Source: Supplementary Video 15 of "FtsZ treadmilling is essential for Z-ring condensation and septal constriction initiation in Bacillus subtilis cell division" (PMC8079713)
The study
FtsZ is a tubulin-like protein whose short filaments move by treadmilling and form the Z-ring at mid-cell, where the dividing wall is built. The authors image FtsZ in live cells and use inhibitors to ask what treadmilling does at each stage of division.

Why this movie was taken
It repeats, in slow growth conditions (poor medium, 30 °C), an inhibitor experiment also done in fast growth conditions. The cells should be strain SH130, with FtsZ-GFP (white) made from the native locus; strain and conditions are inferred from the text. Cells lie flat in a microfluidic chamber under continual flow, first of blank medium, then of medium with PC190723 (PC19), an antibiotic that targets FtsZ and is used to stop treadmilling. Bright bands across the cells are Z-rings. Single panel; clock in hours:minutes, from -00:51 to 01:17, about 1 min per frame; '+PC19' marks treatment. Whether zero is the medium switch or drug arrival (3-4 min later) is not stated. Scale bar 5 µm.

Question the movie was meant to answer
What happens to FtsZ-GFP and to Z-rings at different stages of division when PC19 is added to slowly growing cells?

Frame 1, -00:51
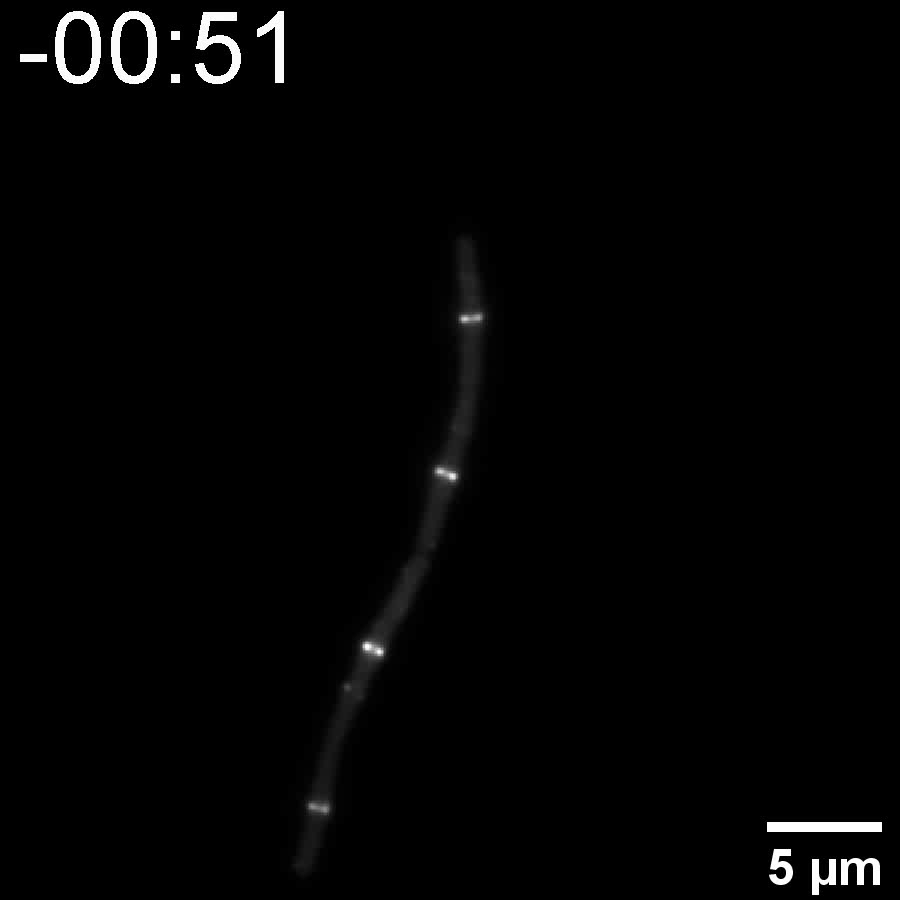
These are rod-shaped *Bacillus subtilis* cells, still joined end to end as a chain. FtsZ is their tubulin-like division protein: it polymerises with GTP into short filaments, which FtsA and SepF anchor to the membrane. Filaments treadmill by gaining subunits at one end and losing them at the other, so the ring turns over while keeping its place. Other work shows that it gathers the machinery, including FtsW and PBP2B, that builds the septum inward. PC19 binds FtsZ and stabilises its filaments; adding it will test whether rings of different ages still need that turnover.

At 51 minutes before zero the cells are untreated, and FtsZ is concentrated in four condensed rings about 7-8 µm apart, probably one per cell. The dim fluorescence along the cell bodies is the remaining pool, mostly unassembled subunits and short filaments. Each ring appears as two bright spots because it is seen edge-on, so their spacing reports ring diameter. All four span nearly the same width, about 1 µm, so none has clearly constricted yet. The third from the top is the brightest and may be the most advanced, because FtsZ builds up at a maturing ring, though one frame cannot establish this. Faint spots just below it could be stray filaments or remnants of an earlier ring. Treadmilling itself is not resolved here.

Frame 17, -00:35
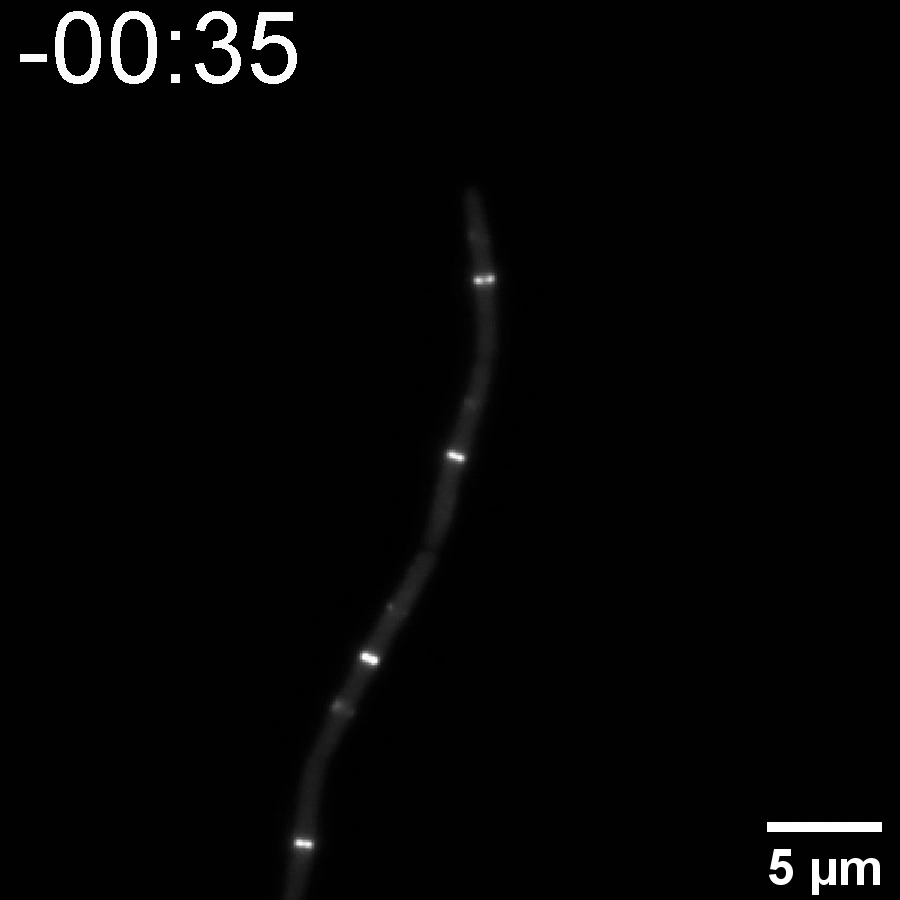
Still untreated, the cells are doing two things at once: older rings are constricting while FtsZ begins assembling at the next division sites. Ring spacing has grown about 15% in 16 minutes, which implies a doubling time of roughly 75-80 minutes, so the cells are healthy. The two edge spots of the second, third and fourth rings have drawn together into short bars about 0.85 µm long, brighter in the third and fourth, while the first ring is still about 0.95 µm across. Septal synthesis is probably shrinking the membrane circle and crowding filaments onto it, perhaps with further recruitment.

Faint FtsZ now flanks the third ring about 2.5 µm away on either side, close to the middle of each future daughter. The lower patch has strengthened into a weak band, so the earlier spots there were probably a nascent ring, not remnants. Fainter spots elsewhere come and go, as expected of short filaments not yet condensed. Rings of several ages will therefore probably meet the drug.

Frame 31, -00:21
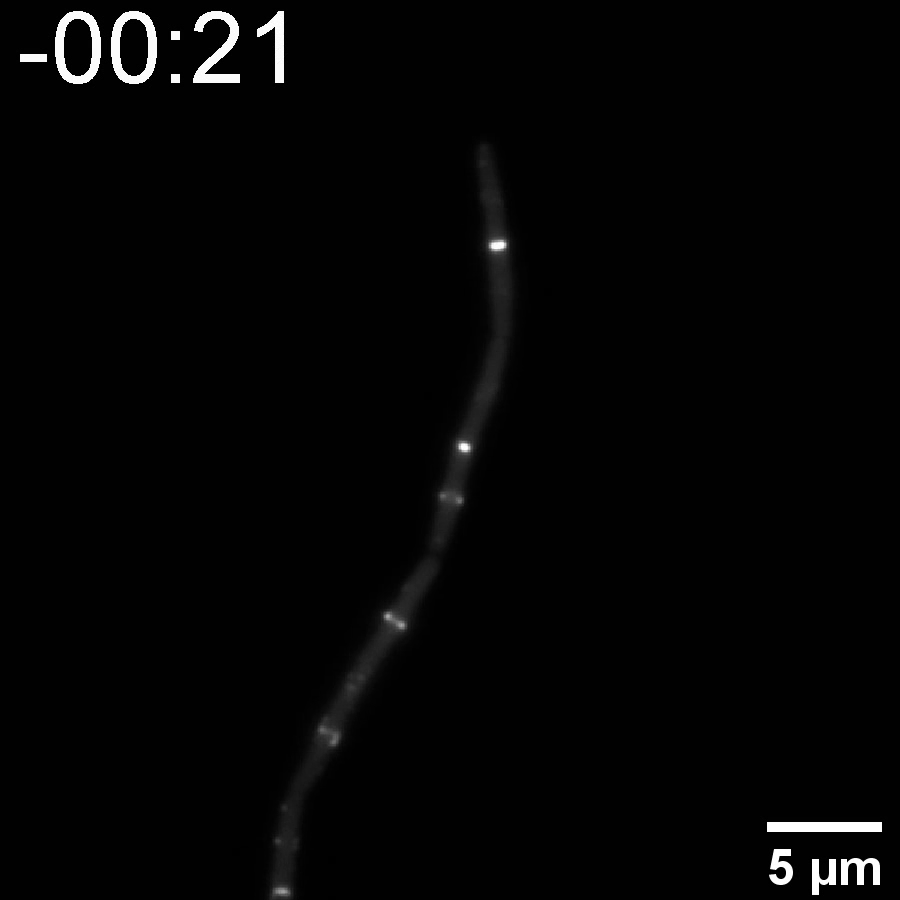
The third cell appears to have finished its septum and released its FtsZ while both daughters assembled their own rings, all without drug. Its ring shrank to one bright spot, dimmed within about five minutes, and has left only faint puncta. As the closing septum runs out of membrane edge, filaments probably disassemble there. In the upper daughter, loose FtsZ patches spread along the cell condensed into a tight two-spot ring in about three minutes, as that old ring faded. Freed subunits may have fed it, though timing alone cannot prove this. The lower daughter's ring is brighter too, but still tilted and uneven.

The second ring is now a single spot, near the end of constriction, and the first has narrowed to a short bar. Below the second, one daughter already has a nascent ring; its sister shows only transient spots, so sisters need not assemble in step. Constriction from nearly full diameter to disappearance takes roughly 30 minutes here, a useful untreated reference for the drug.

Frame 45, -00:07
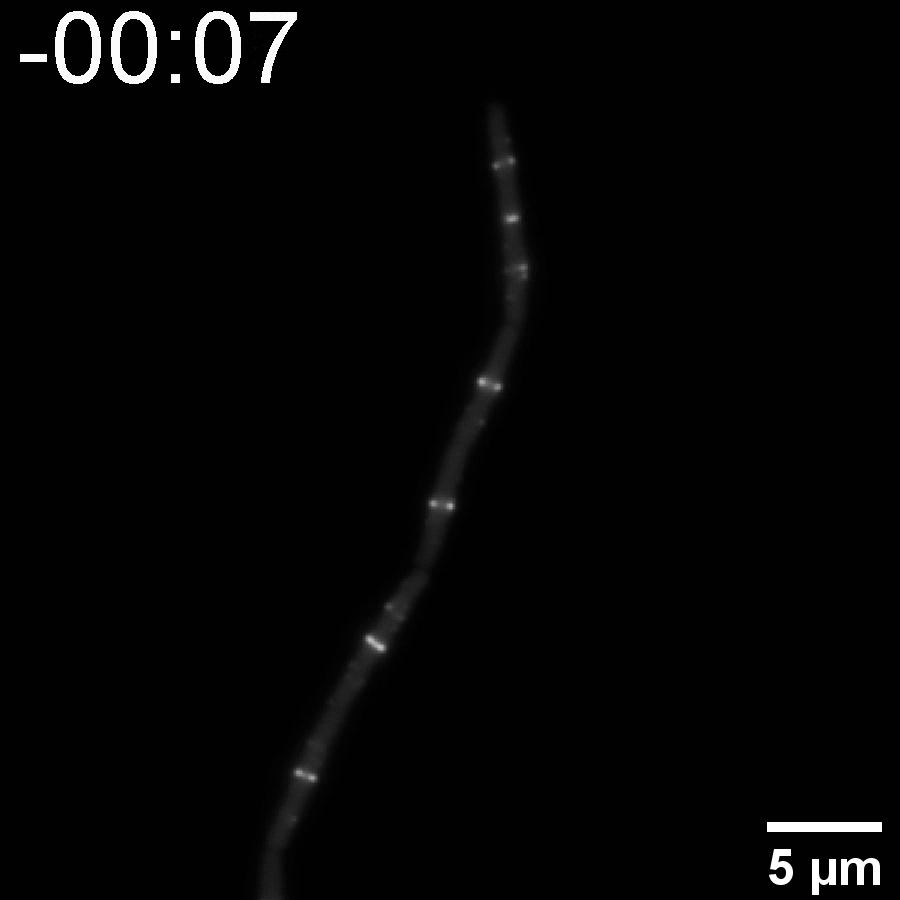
The second and then the first septum are finishing without drug, and their daughters are assembling new rings. FtsZ in the second ring's spot fades within about five to seven minutes. Meanwhile, in the lagging upper daughter, filaments scatter over a couple of micrometres, then gather into a narrow band between -00:14 and -00:12. Such rapid gathering probably combines treadmilling, which lets short filaments meet, with crosslinking that holds them; capture at a marked site would look similar. Its sister already had a ring, so assembly need not await release from the old one.

The first ring has closed to a dimming spot, with young rings about 2.5 µm away in both halves, begun nearly in step. The lower one is still loose. In the third cell's daughters, the lower tilted ring has straightened, while the upper has brightened into a continuous bar, perhaps starting to constrict. The drug should therefore meet rings from assembling to nearly closed.

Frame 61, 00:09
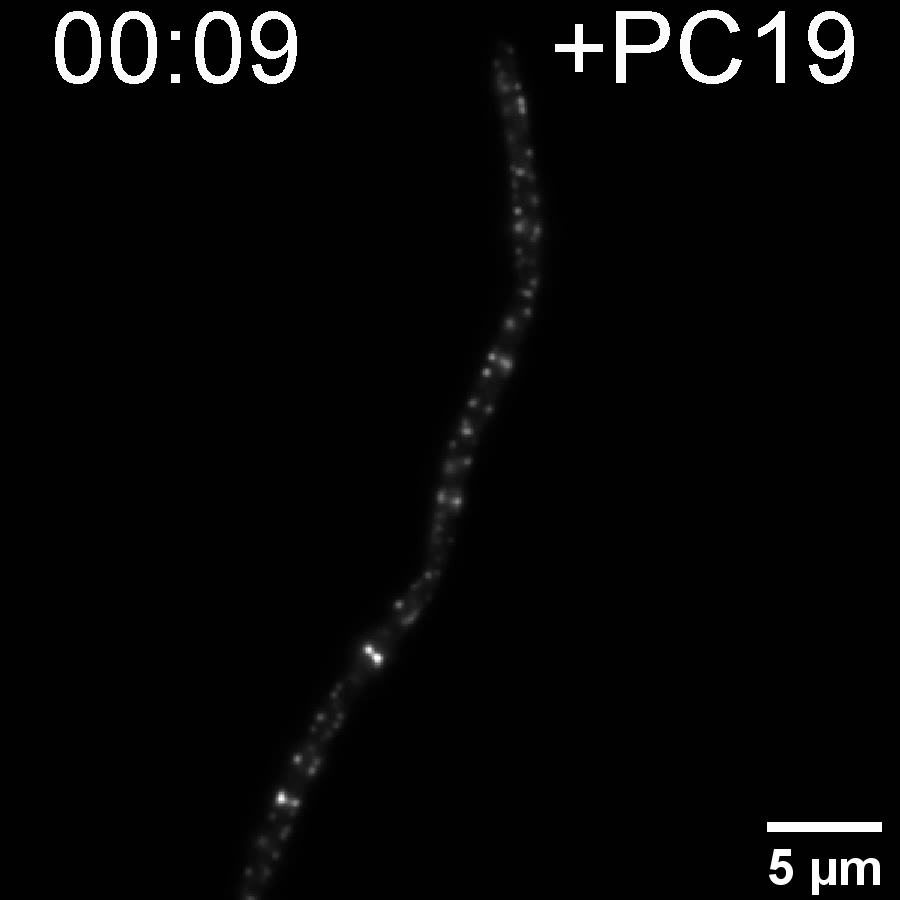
PC19 has driven FtsZ out of its soluble pool into stable, scattered assemblies, and the young rings in the upper cells are coming apart. Before zero, the first septum's FtsZ vanished and its lower daughter's loose ring tightened. Puncta appear at 00:01 and run along the whole chain by 00:02, while the diffuse signal falls by about a quarter. Stabilised filaments probably nucleate on much of the membrane and cannot recycle subunits to mid-cell. Such an early onset fits zero being drug arrival better than the medium switch.

FtsZ also returns to septa that had just lost it: a band crosses the first cell's old site by 00:02, and a bright focus marks the second cell's by about 00:06. Leftover division proteins or curved membrane there may capture filaments, or the septa had not quite sealed. A band under the drug is therefore not proof of an active ring.

Rings differ in their response: the upper cells' young rings lose FtsZ or break into uneven clusters, whereas both rings in the third cell's daughters first gain FtsZ. The upper of these, bright and slightly narrowed, was the likeliest to be constricting, so an active septum may hold it together. Ring spacing still rises about 14%, so growth continues.

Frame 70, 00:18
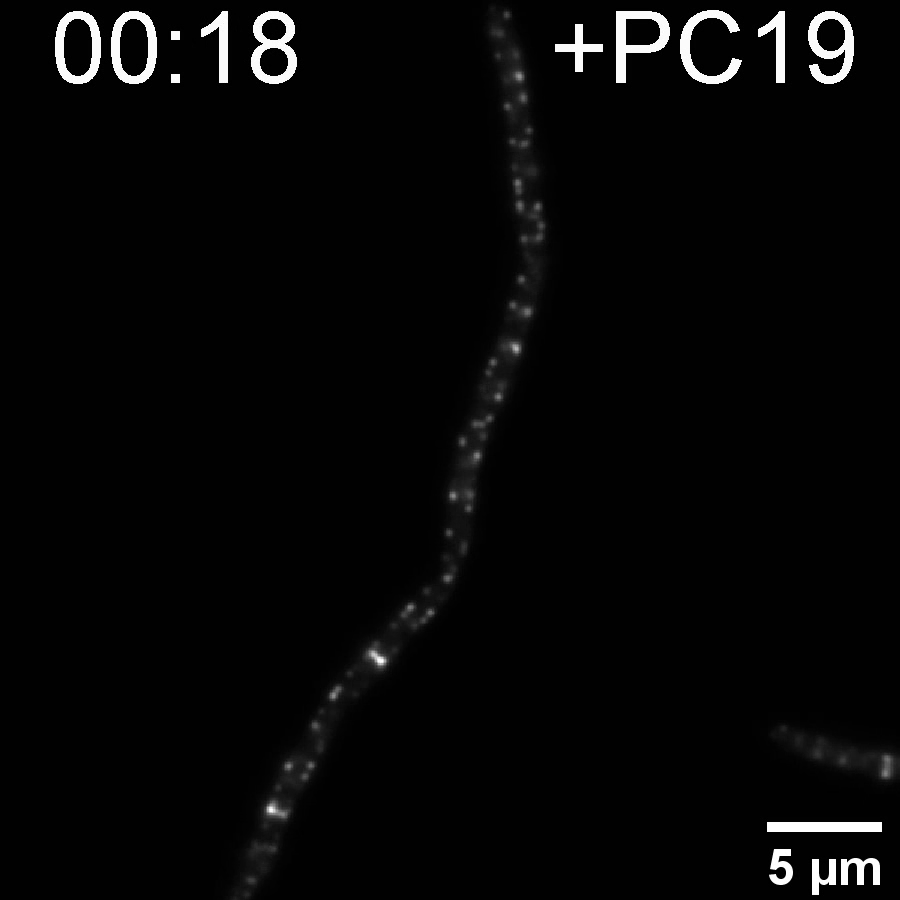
PC19 has settled FtsZ into a stable scatter, and rings now separate by stage. The young rings above have lost their shape: the uppermost is a loose cluster, the next a lopsided focus, and the second cell's lower one a few separate puncta. FtsZ that had returned to the first cell's closed septum gathers into a bright focus by about 00:14 and has largely dispersed by 00:18, while some still marks the second cell's septum. Many other foci stay put for several minutes, as expected of stabilised filaments on the membrane. Without turnover, stray filaments probably cannot be recycled into a band.

The third cell's upper daughter keeps its bright ring, its two spots filling into a continuous bar about 0.9 µm long. That could reflect slow constriction, but the bar is little shorter than at 00:09, so septal progress is unproven. Its sister's ring also survives, brighter on one side, so intermediate rings can persist unevenly. Growth continues, with spacing up about 8%, so failing assembly is not general cell arrest. A neighbouring cell, moved into view rather than newly grown, carries a full-width ring of unknown age, so it cannot yet test the stage dependence.

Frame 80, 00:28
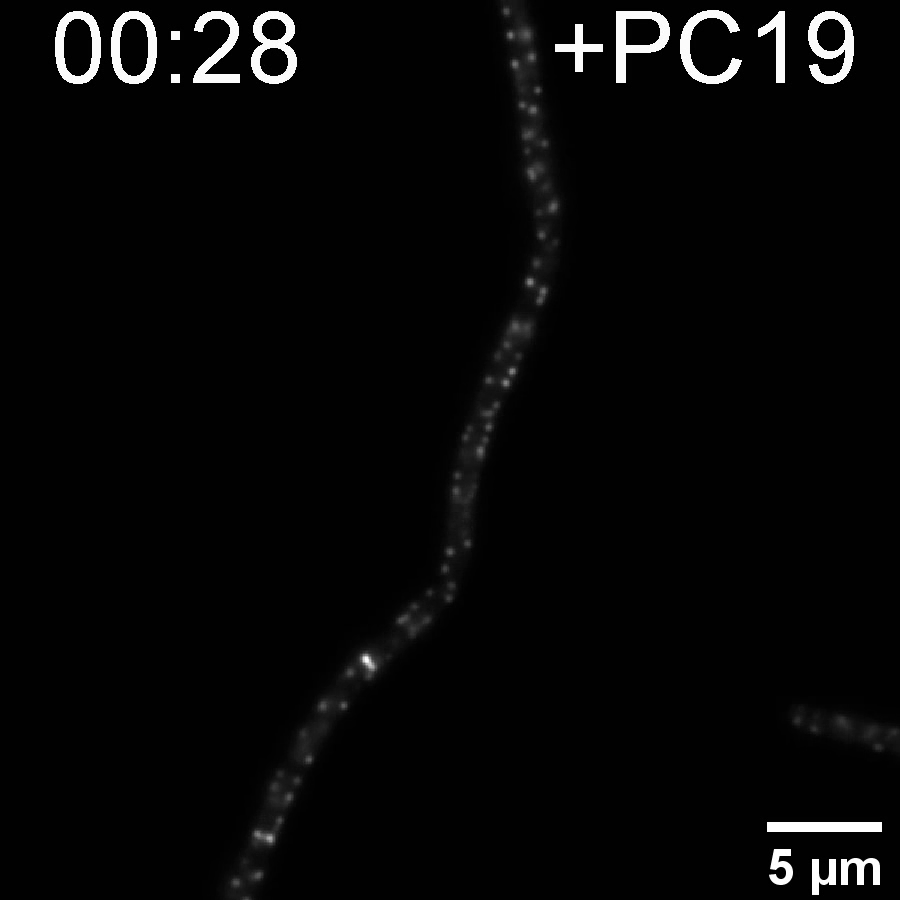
The oldest surviving ring is now probably constricting under PC19, while the younger rings keep dissolving into the scatter. In the third cell's upper daughter, FtsZ shrinks from a bar of about 0.9 µm to a bright spot with a short tail, together roughly 0.75 µm. This strengthens the case for septal progress that was unproven at 00:18, although filaments lost from one edge could look similar. After 28 minutes of drug it is still open, so closure may be slower than the untreated reference. Other work in *B. subtilis* shows that treadmilling is dispensable once constriction has begun, although its arrest slows the septal enzyme PBP2B (PMC10994842).

Its sister's ring loses its bright side to become two dimmer, more even spots, so it persists without clearly narrowing. Higher up, the second cell's lopsided focus spreads into a faint patch, probably because its remaining filaments are no longer gathered. The spacing between the two surviving rings grows by about 10%, yet no new band condenses anywhere: the cells elongate but cannot start division. The neighbouring cell's ring has moved out of view.

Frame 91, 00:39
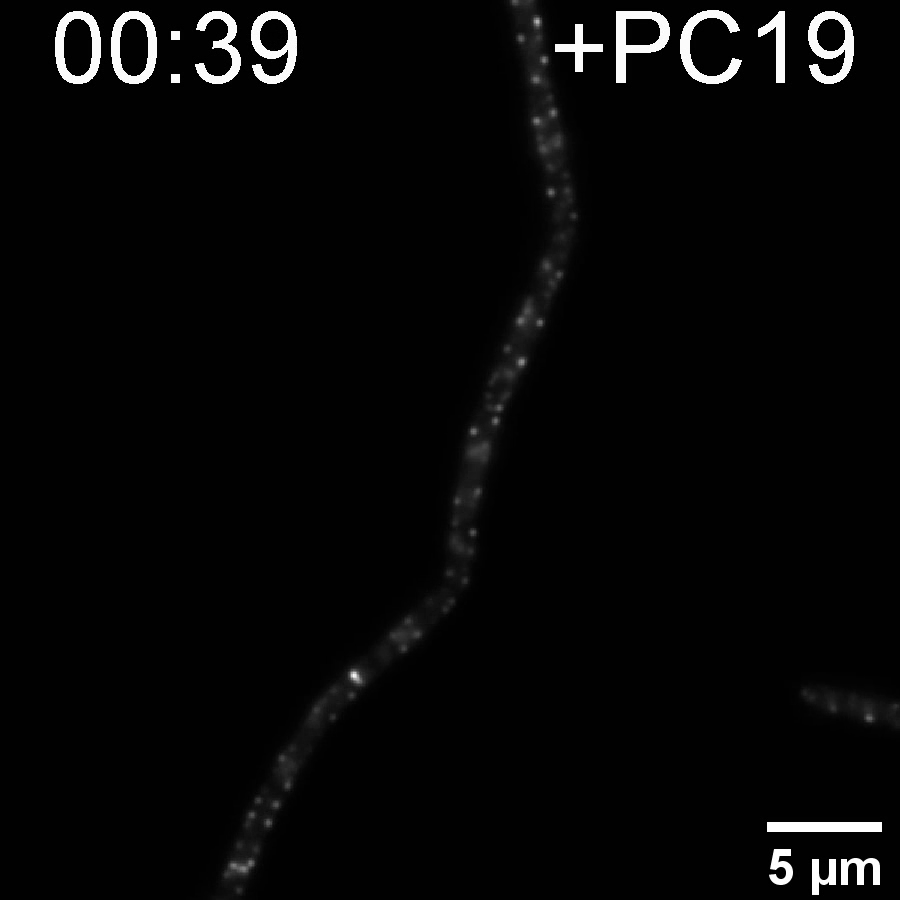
The oldest ring is still closing under PC19, but slowly, while FtsZ elsewhere stays on the membrane without condensing into new rings. In the third cell's upper daughter, the bar flickers in length but shortens from about 0.75 to 0.6 µm, ending as a compact spot with a faint tail. If it began near -00:07, it has already outlasted the roughly 30-minute untreated reference. PC19 may slow septal synthesis, or may delay FtsZ's release.

Its sister's ring stays nearly cell-wide and grows more ragged, so persisting is not the same as progressing. Higher up, hazy clusters collect without tightening. Two lie where young rings fell apart and are probably their remnants. A third, visible from about 00:33, lies about 2 µm from the second cell's failed lower ring, roughly halfway to the newest septum. That is near where the next division would be expected, so filaments may be gathering between separating nucleoids without condensing. Spacing between the two surviving rings rises about 9%, close to untreated growth: elongation continues as new division fails.

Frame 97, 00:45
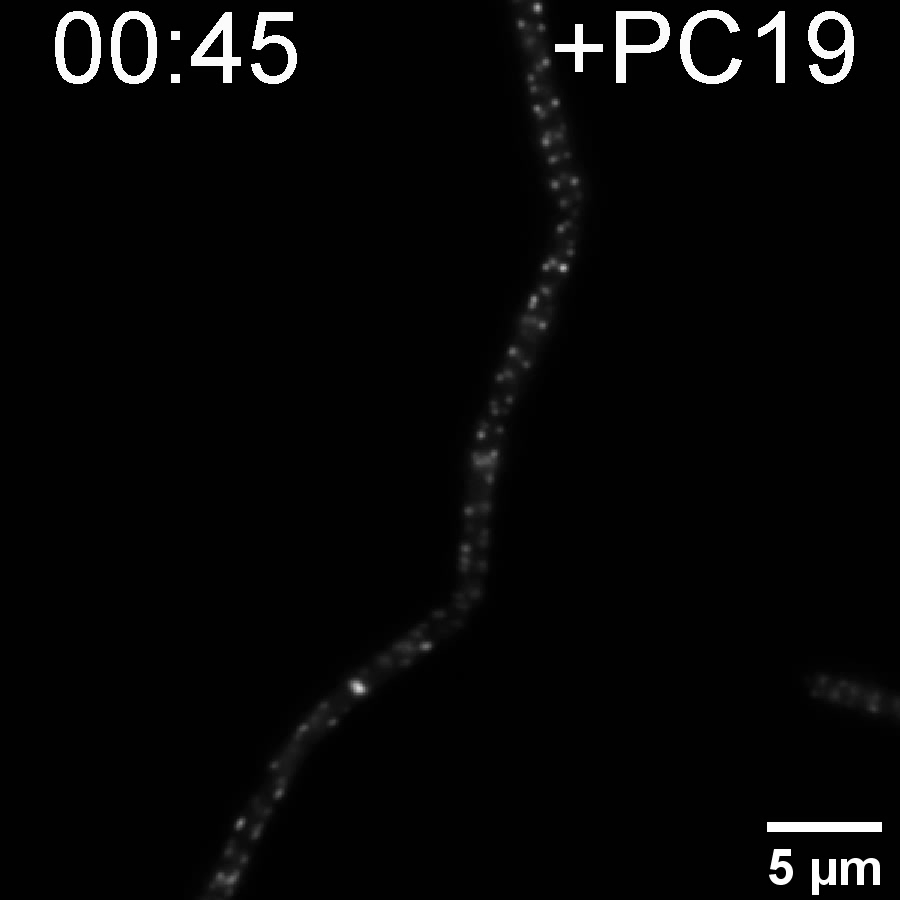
FtsZ remains locked in the states PC19 left it in: the oldest ring persists without clear further closure, and no scattered assemblies have matured into a convincing ring. In the third cell's upper daughter, the compact spot of 00:39 becomes a short bar again from 00:40 to 00:44 and rounds into an oval spot at 00:45, flickering around 0.65 µm. Its FtsZ stays bright rather than fading as it did when untreated septa finished, so slow synthesis or delayed release both remain possible.

Higher up, the hazy cluster beyond the second cell's failed lower ring sharpens into an uneven band across the cell. It lies about 2 µm from that ring, at a probable next division site, so filaments may still find the site although they do not condense there. Neighbouring foci sharpen too, so better focus could explain much of the sharpening. The sister ring remains ragged and nearly cell-wide. Spacing between it and the oldest ring grows roughly 4% in six minutes, so elongation continues.

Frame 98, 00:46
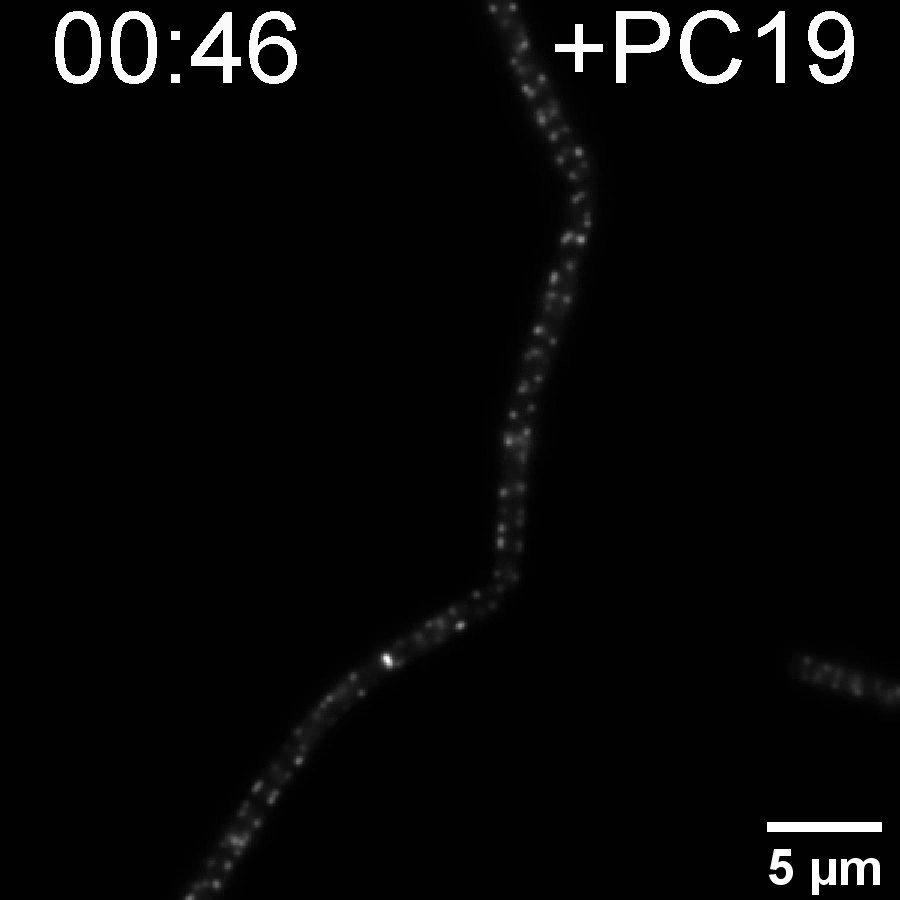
FtsZ is essentially frozen in its PC19 pattern, with little real change in this minute. The chain shifts as a whole, but many foci keep their arrangement, including the opposed pair and the column of spots below the hazy cluster in the upper cells. In other work, treadmilling in *B. subtilis* runs at roughly 30 nm/s, enough to carry filament ends more than a micrometre in a minute. Foci that hold their places fit stabilised filaments that neither travel nor release subunits, though one-minute sampling cannot show treadmilling directly.

The hazy cluster, which looked like an uneven band at 00:45, is now two separate edge foci with haze between them. This weakens my suggestion of local regrouping: the band was probably fluctuation or focus. The oldest ring remains a bright, short bar across the cell, neither closing nor releasing its FtsZ. Its sister is still ragged, and the spacing between them is unchanged, as expected over so short a time.

